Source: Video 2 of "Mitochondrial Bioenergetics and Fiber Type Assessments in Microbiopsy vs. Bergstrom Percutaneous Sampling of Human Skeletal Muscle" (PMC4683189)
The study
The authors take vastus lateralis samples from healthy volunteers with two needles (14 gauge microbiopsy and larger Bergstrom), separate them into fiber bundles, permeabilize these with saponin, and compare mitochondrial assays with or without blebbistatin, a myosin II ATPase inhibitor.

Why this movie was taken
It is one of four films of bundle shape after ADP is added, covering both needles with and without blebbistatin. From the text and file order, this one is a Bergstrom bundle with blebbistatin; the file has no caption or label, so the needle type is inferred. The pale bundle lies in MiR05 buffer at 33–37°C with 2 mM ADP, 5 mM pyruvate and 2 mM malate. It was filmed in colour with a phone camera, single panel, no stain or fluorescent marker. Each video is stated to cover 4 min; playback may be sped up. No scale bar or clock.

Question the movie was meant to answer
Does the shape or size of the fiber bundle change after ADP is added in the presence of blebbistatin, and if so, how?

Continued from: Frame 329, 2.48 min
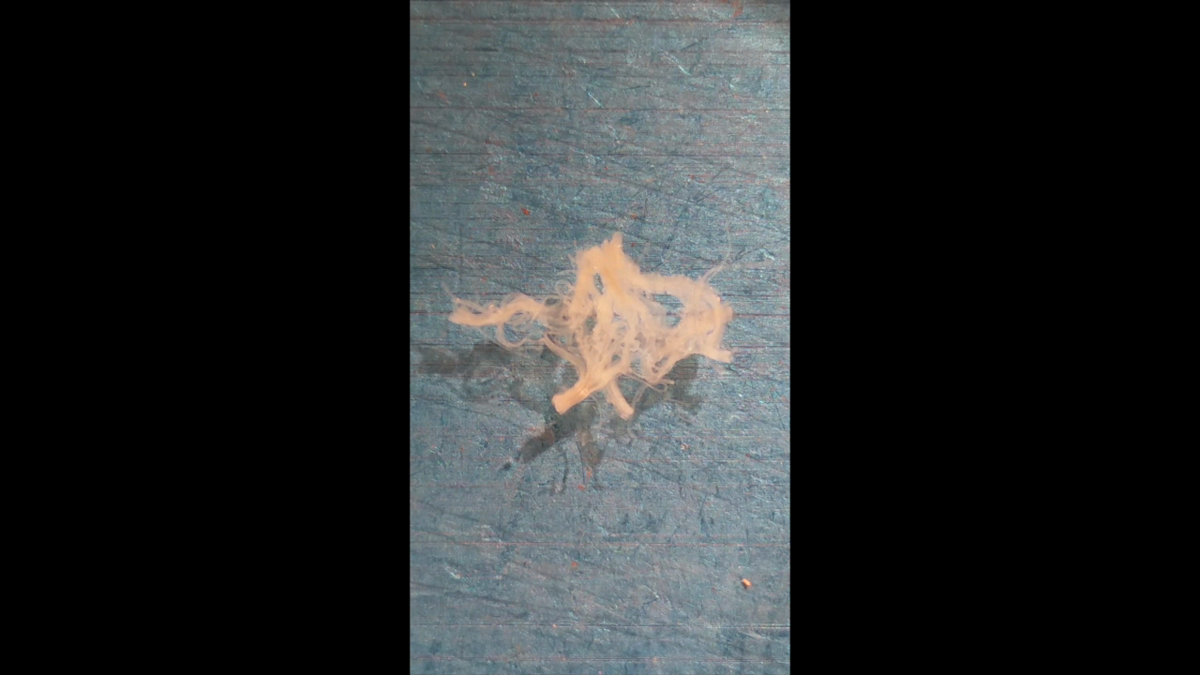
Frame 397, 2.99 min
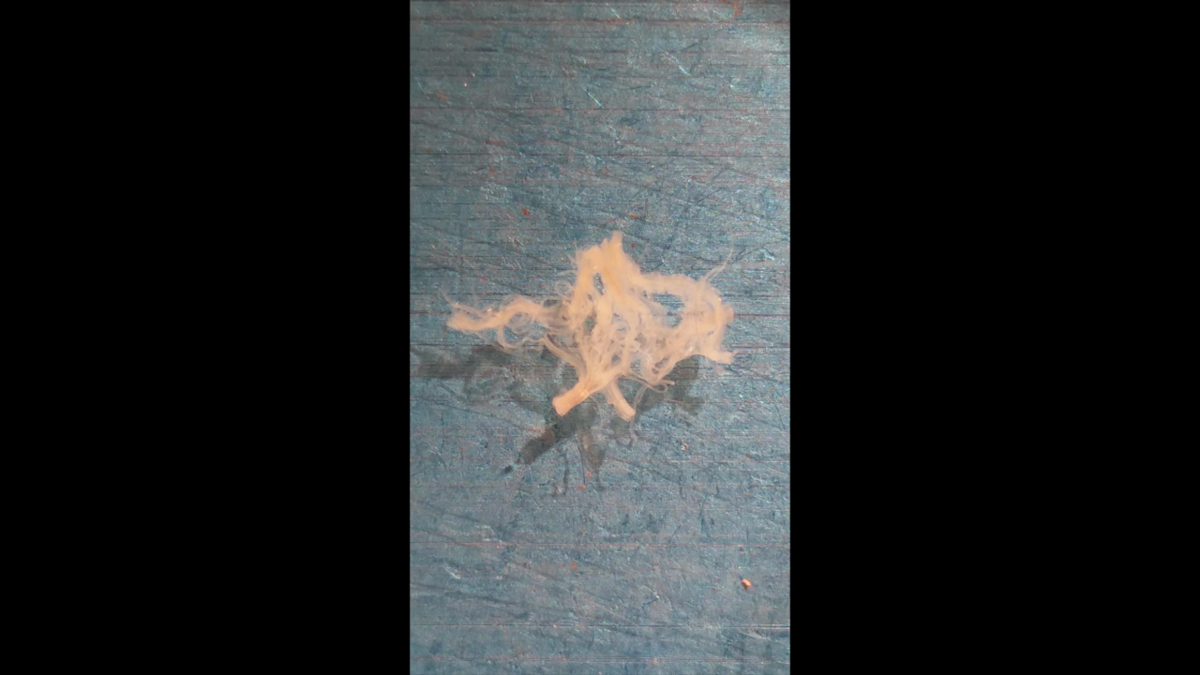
The bundle is still relaxed, and its sideways spreading has nearly run down. The side arm's free end now mostly swings toward the lower cut ends, by about 2% of the bundle's width, while the overall width grows by only about 1%. The opposite lobe almost holds its place. The span from the upper lobes to the larger cut end still rises by about 1%, much as before.

The arm bends gradually while keeping its calibre, and the fibers beneath it remain looped, so it is probably pivoting where it joins the core rather than shortening. Its shadow shifts about as far as the arm itself, which points to a sideways swing rather than the free end sinking. Passive settling explains the motion better than myosin force, which should gather the joined fibers. With ADP probably present for over two minutes, blebbistatin still appears to prevent gross contraction, although weak tension and mitochondrial ATP production remain unseen.

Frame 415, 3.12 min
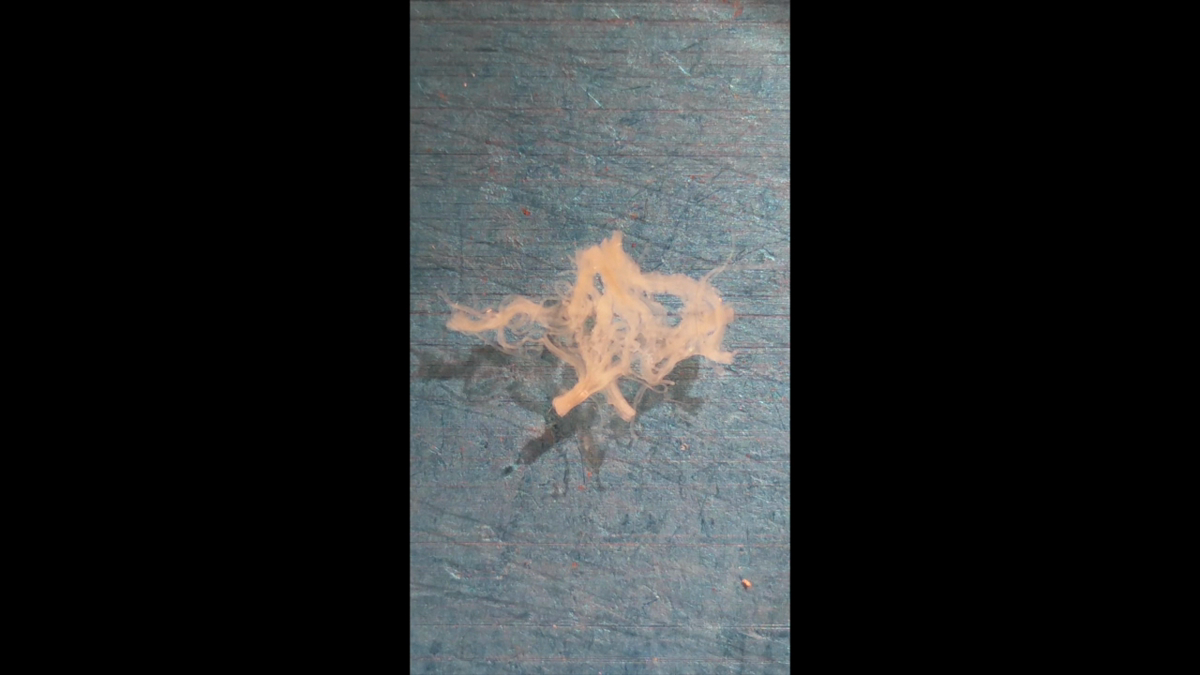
The bundle holds its relaxed shape over these eight seconds. The side arm, both lobes and the lower cut ends keep their places to within about half a percent of the bundle's width, the gap in the opposite lobe stays open, and the fibers beneath the arm remain looped.

At its last pace the arm would have swung by only about half a percent of the bundle's width; it swings by slightly less, so its passive settling is probably slowing further. The more useful result is negative: about three minutes in, with ADP probably still present, the joined fibers show no delayed shortening or twitch. That is what would be expected if blebbistatin still keeps most myosin from generating force, although exhausted nucleotide or weak tension within slack fibers would look the same, and mitochondrial ATP production remains unseen.

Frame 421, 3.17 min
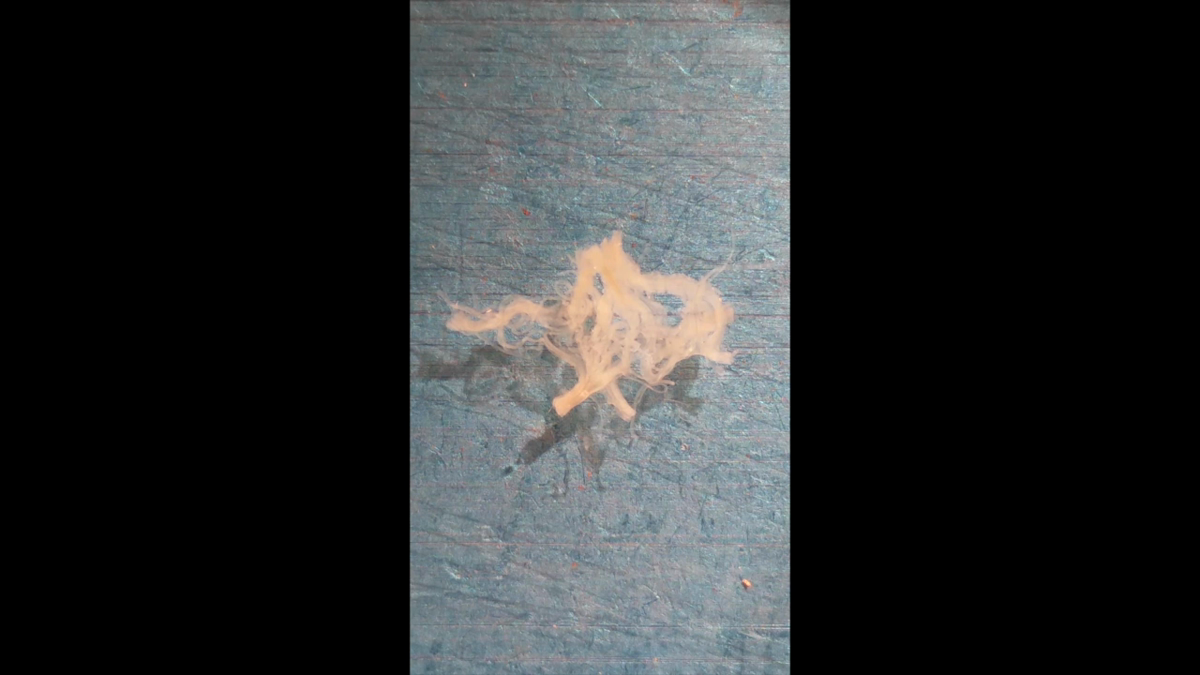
The bundle stays relaxed and does not visibly change over these three seconds. The side arm, both lobes and the lower cut ends hold their places, the gap in the opposite lobe stays open, and the fibers beneath the arm neither tighten nor straighten. The slightly paler look of the fibers is not evidence of myofibrils swelling or changing density, because the lighting of the whole field shifts too.

Creep at the last measured pace would be hard to see over so short a time, so this interval cannot tell whether settling has finished. No twitch or late shortening appears, as expected if blebbistatin still keeps most myosin from generating force, though weak tension in slack fibers cannot be excluded.

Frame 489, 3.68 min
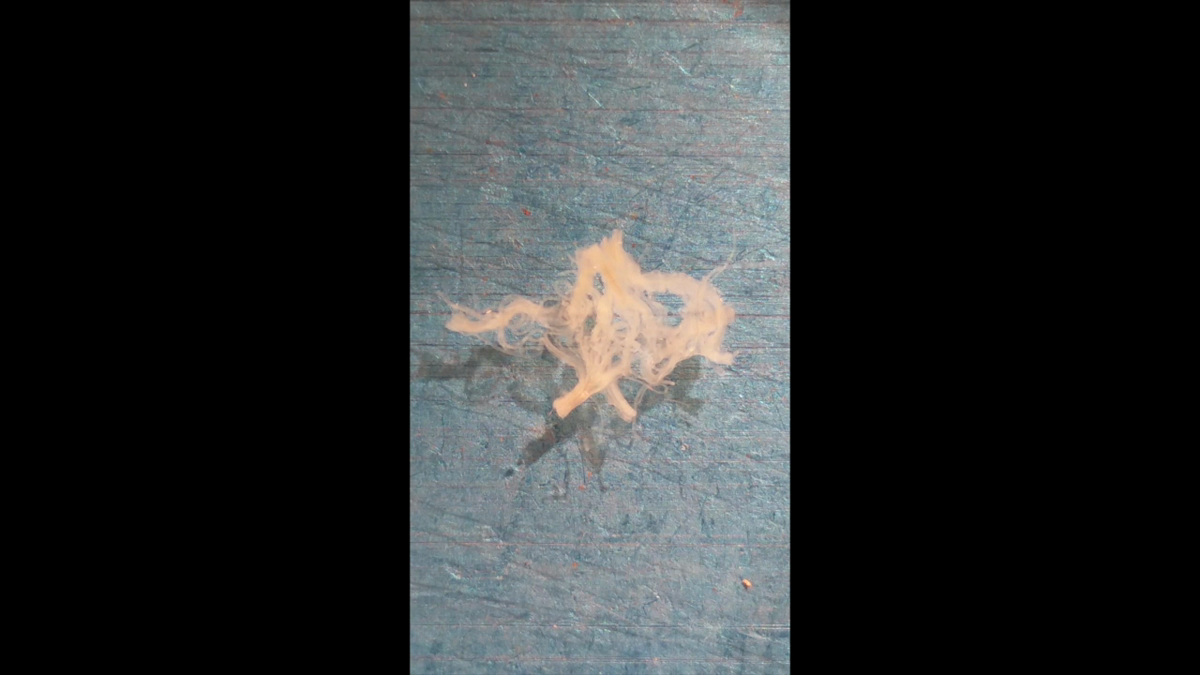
The side arm has essentially finished swinging, and the bundle remains relaxed. At the pace seen shortly before three minutes, the arm's free end should have swung by about 2% of the bundle's width over this half minute, but it moves by less than half a percent. The earlier still intervals were too short to decide this. The long axis behaves differently: the upper lobes and the larger lower cut end keep moving apart, by a little over 1% of their span, at much the same pace as before. The motion is small but steady, and opposite to shortening.

An arm that slows and stops fits a passive segment reaching a slack rest shape as elastic recoil or residual flow runs out. The continued lengthening could be slower passive recoil, or fibers that shortened early slowly letting go. The gaps stay open, the segments keep their calibre and the fibers beneath the arm remain looped, so no delayed contraction gathers the joined fibers. Blebbistatin probably still restrains most myosin, although spent nucleotide or weak tension in slack fibers could look the same, and mitochondrial ATP production remains unseen.

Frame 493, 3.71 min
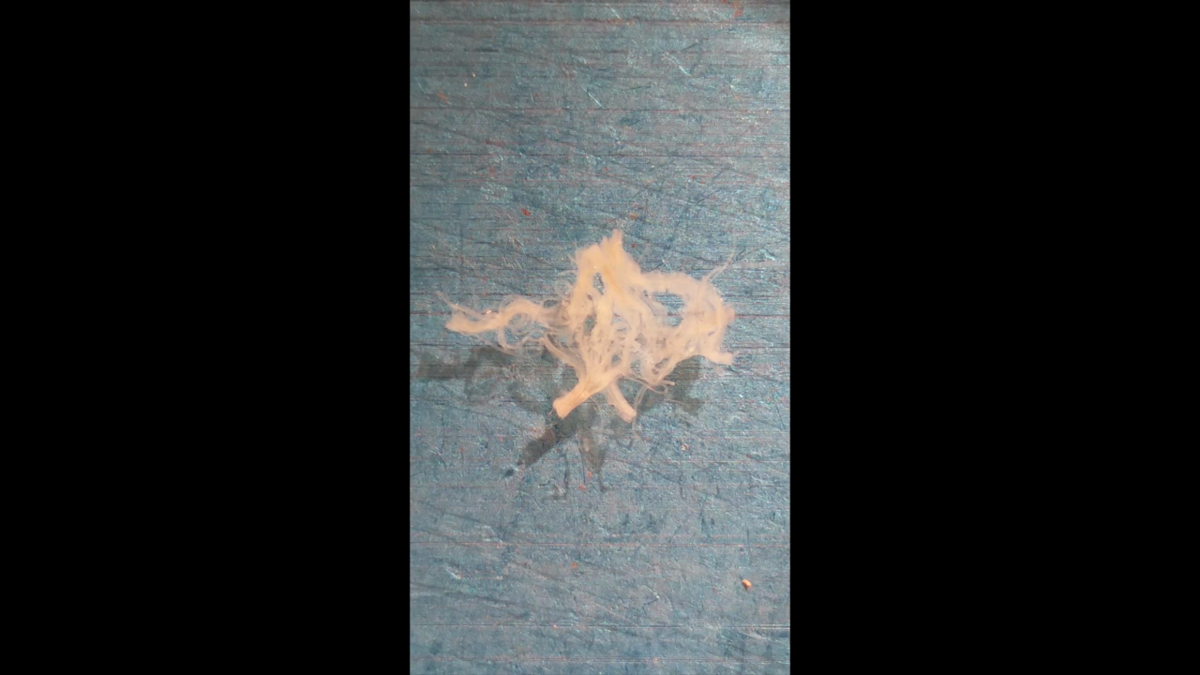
The bundle stays slack and does not visibly change over these two seconds or so. The side arm, both lobes and the two lower cut ends hold their places, as do their shadows, and the fibers beneath the arm remain looped.

The joined fibers therefore show no late twitch or abrupt shortening, which is compatible with blebbistatin still holding most myosin heads in weak actin-binding states. The interval is too short to test whether the slow lengthening between the upper lobes and the cut ends continues. Weak tension in slack fibers, spent nucleotide or ongoing mitochondrial ATP production would all leave the outline equally still.

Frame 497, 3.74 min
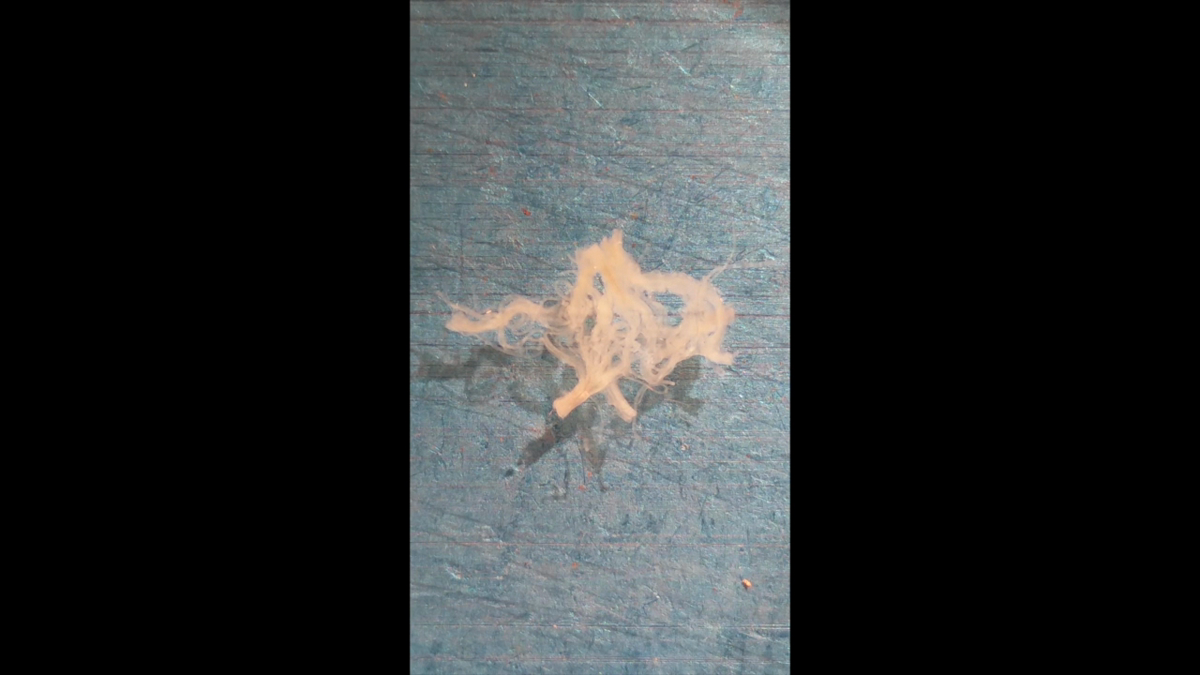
The bundle remains slack and does not visibly change over these two seconds. The side arm, both lobes and both cut ends keep their positions and calibre, the gap in the opposite lobe stays open, and the bundle's shadow is still, so the joined fibers show neither a twitch nor any sinking or turning in the buffer.

With the previous interval, this gives only about four seconds of stillness, too short to test for the very slow creep of the cut ends. It does extend the absence of abrupt shortening to nearly the end of the film, as expected if blebbistatin keeps most myosin from generating force. Weak tension in slack fibers or depleted nucleotide would look the same, and the outline cannot report whether the mitochondria are still phosphorylating ADP.

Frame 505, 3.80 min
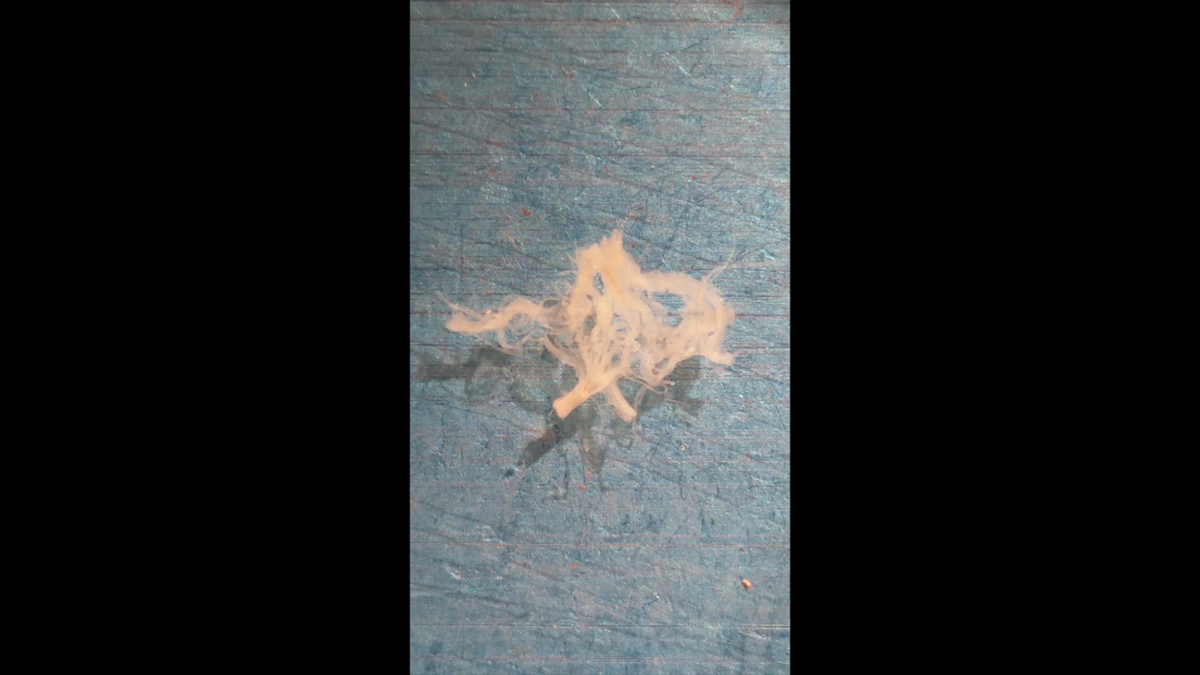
The bundle stays slack and shows no visible change over these three to four seconds. The side arm, both lobes and both cut ends hold their positions and calibre, and their shadows are still, so the joined fibers neither twitch nor shorten, and the bundle neither sinks nor turns.

Together with the two intervals before, this makes about seven to eight seconds without visible movement close to the end of the film. The arm's swing has probably finished, but very slow lengthening of the long axis would be missed over so short a time. In other work, blue light inactivates blebbistatin (PMC4886532), so loss of inhibition under the filming light might have released a late contraction. None appears, so enough inhibitor probably remains to keep most myosin heads from generating force, unless nucleotide is spent or the thin filaments are not switched on. Weak tension in slack fibers and mitochondrial ATP production remain unseen.

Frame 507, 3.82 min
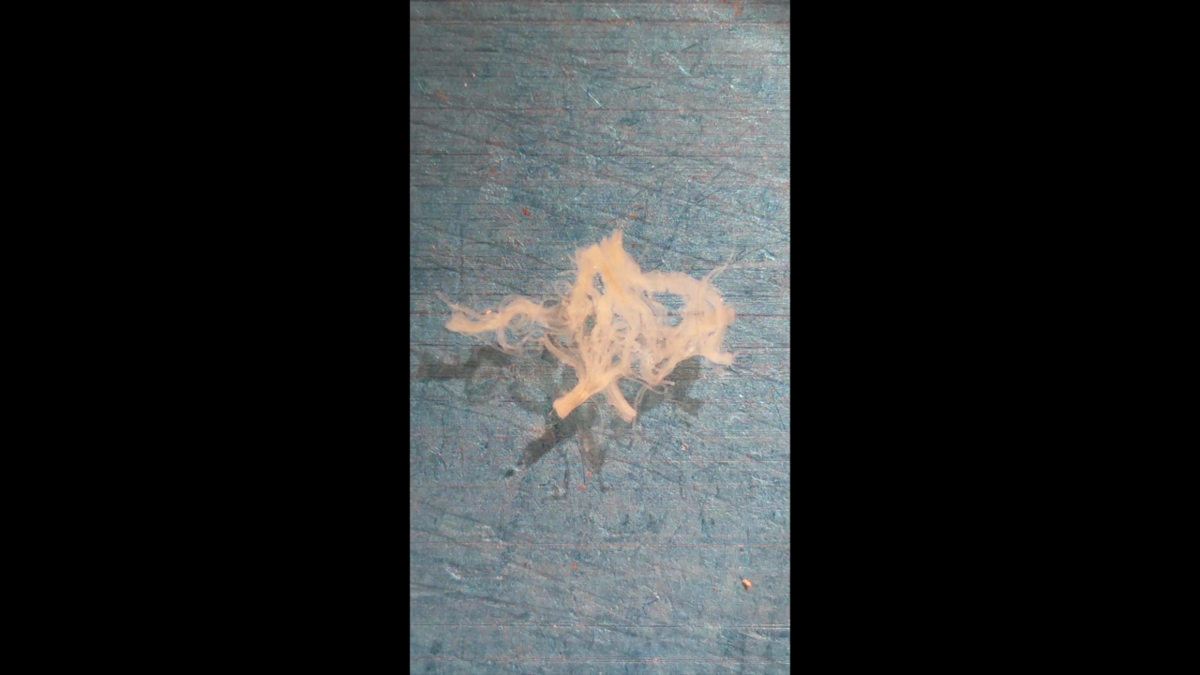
The bundle remains slack and does not visibly change over this second or so. The side arm, both lobes and both cut ends keep their positions and calibre, the gap in the opposite lobe stays open, the fibers beneath the arm stay looped, and the shadows are still, so the joined fibers neither twitch nor shorten.

The interval is too short to test for slow creep, and it only extends the recent run without visible movement to about eight or nine seconds. Close to the end of the film, the outline is still what would be expected if blebbistatin keeps most myosin heads in weak actin-binding states. Spent nucleotide, thin filaments that were never switched on, or weak tension in slack fibers would look the same, and the shape gives no reading of mitochondrial ATP production.

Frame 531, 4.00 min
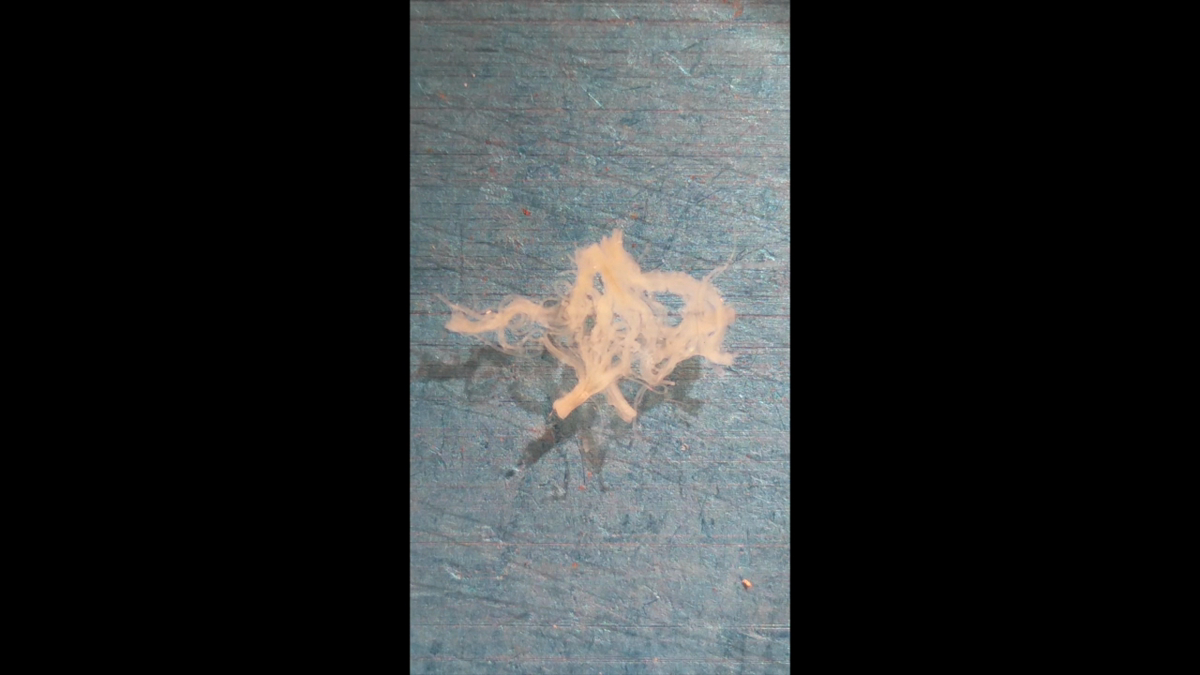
The bundle ends the film slack and almost at rest. Over these eleven seconds the side arm, both lobes and their shadows hold their places, and the fibers beneath the arm stay looped, so the arm's swing has finished. The larger cut end still creeps away from the upper lobes, by about half a percent of their span, so the long axis is lengthening very slowly to the end.

Across the film, the bundle did change shape after ADP was probably added. First came an early shortening of 8 to 12% along the strand to the larger cut end, then an outward spread that slowed with time and left the bundle about 20% wider than at the start, while the span recovered to about 3 to 4% beyond its starting length. Its segments kept roughly their calibre, so this was mainly opening and pivoting rather than gross contraction or clear swelling. That is what blebbistatin should produce by keeping most myosin from generating force, though a small early contraction is likely enough to mention. Only the untreated bundles could show that the inhibitor is responsible, and weak tension in slack fibers and mitochondrial ATP production remain unseen.

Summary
Saponin-permeabilized human muscle fibers admit ADP, pyruvate and malate directly. Their mitochondria can then phosphorylate ADP, while the nucleotides also reach myosin, which could shorten the sarcomeres unless blebbistatin holds its heads in weak actin-binding states. At 0.00 min the bundle is slack and splayed. Liquid is pipetted over it at about 0.07 min. The span from the upper lobes to the larger cut end then falls by 8 to 12%, fastest at about 0.22 to 0.33 min, as the lobes close together and thin fibers loop beneath the side arm. From 0.51 to about 3 min the bundle opens outward at a falling pace: the side arm pivots, the cut ends separate and the span recovers. From about 3.7 to 4.00 min the arms are essentially still, while the span goes on lengthening very slowly to the end. Slowing, outward movement without thickening suggests passive recoil or fading flow rather than sustained myosin force. Mitochondrial respiration cannot be seen.

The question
The bundle does change shape, but it does not contract into a smaller mass. Comparing 0.00 with 4.00 min, its overall width grows by about 20%, while its long span ends 3 to 4% longer than at the start. The fibers open and pivot, and the thick segments keep roughly their calibre, so neither clear shortening nor swelling explains the spread. The frames at 0.00, 0.51, 1.33 and 2.48 min show the change; 3.71 and 4.00 min show the near-plateau. In the first film of the same study, unlabelled but probably the untreated Bergstrom bundle, the tissue instead keeps shrinking for four minutes, with the area within its outer outline falling by about 60%. This answers the descriptive question clearly for one bundle, in two dimensions. It answers the cause only partly, because pipetting disturbed the bundle, ADP arrival is inferred, the treatments are not labelled, and the bundles differ in starting shape.

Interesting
First, the long span shortens early and then slowly recovers. This could be a brief contraction before myosin was fully inhibited, or flow folding a slack bundle. The shortening speeds up some seconds after the pipette has gone and the visible swirls have faded, so I favour a small contraction, with low to moderate confidence. Adding buffer without ADP, and measuring force and sarcomere length by laser diffraction, would separate them.

Second, thin fibers beneath the side arm loop as the strand shortens and stay looped while thicker segments remain smooth. Neighbours may have shortened unequally, perhaps through uneven inhibition or fiber type, or flow may have slackened loose fibers. Confidence in a biological cause is low. Sarcomere imaging followed by myosin heavy-chain staining of the same fibers would test it.

Third, the cut ends stay compact while the fibers between them spread. Collagen, which saponin should spare, may still bind the ends and act as the hinge for pivoting, although needle or forceps crushing could also hold them. Confidence is moderate. Collagen imaging by second-harmonic microscopy and mild collagenase treatment would test it.

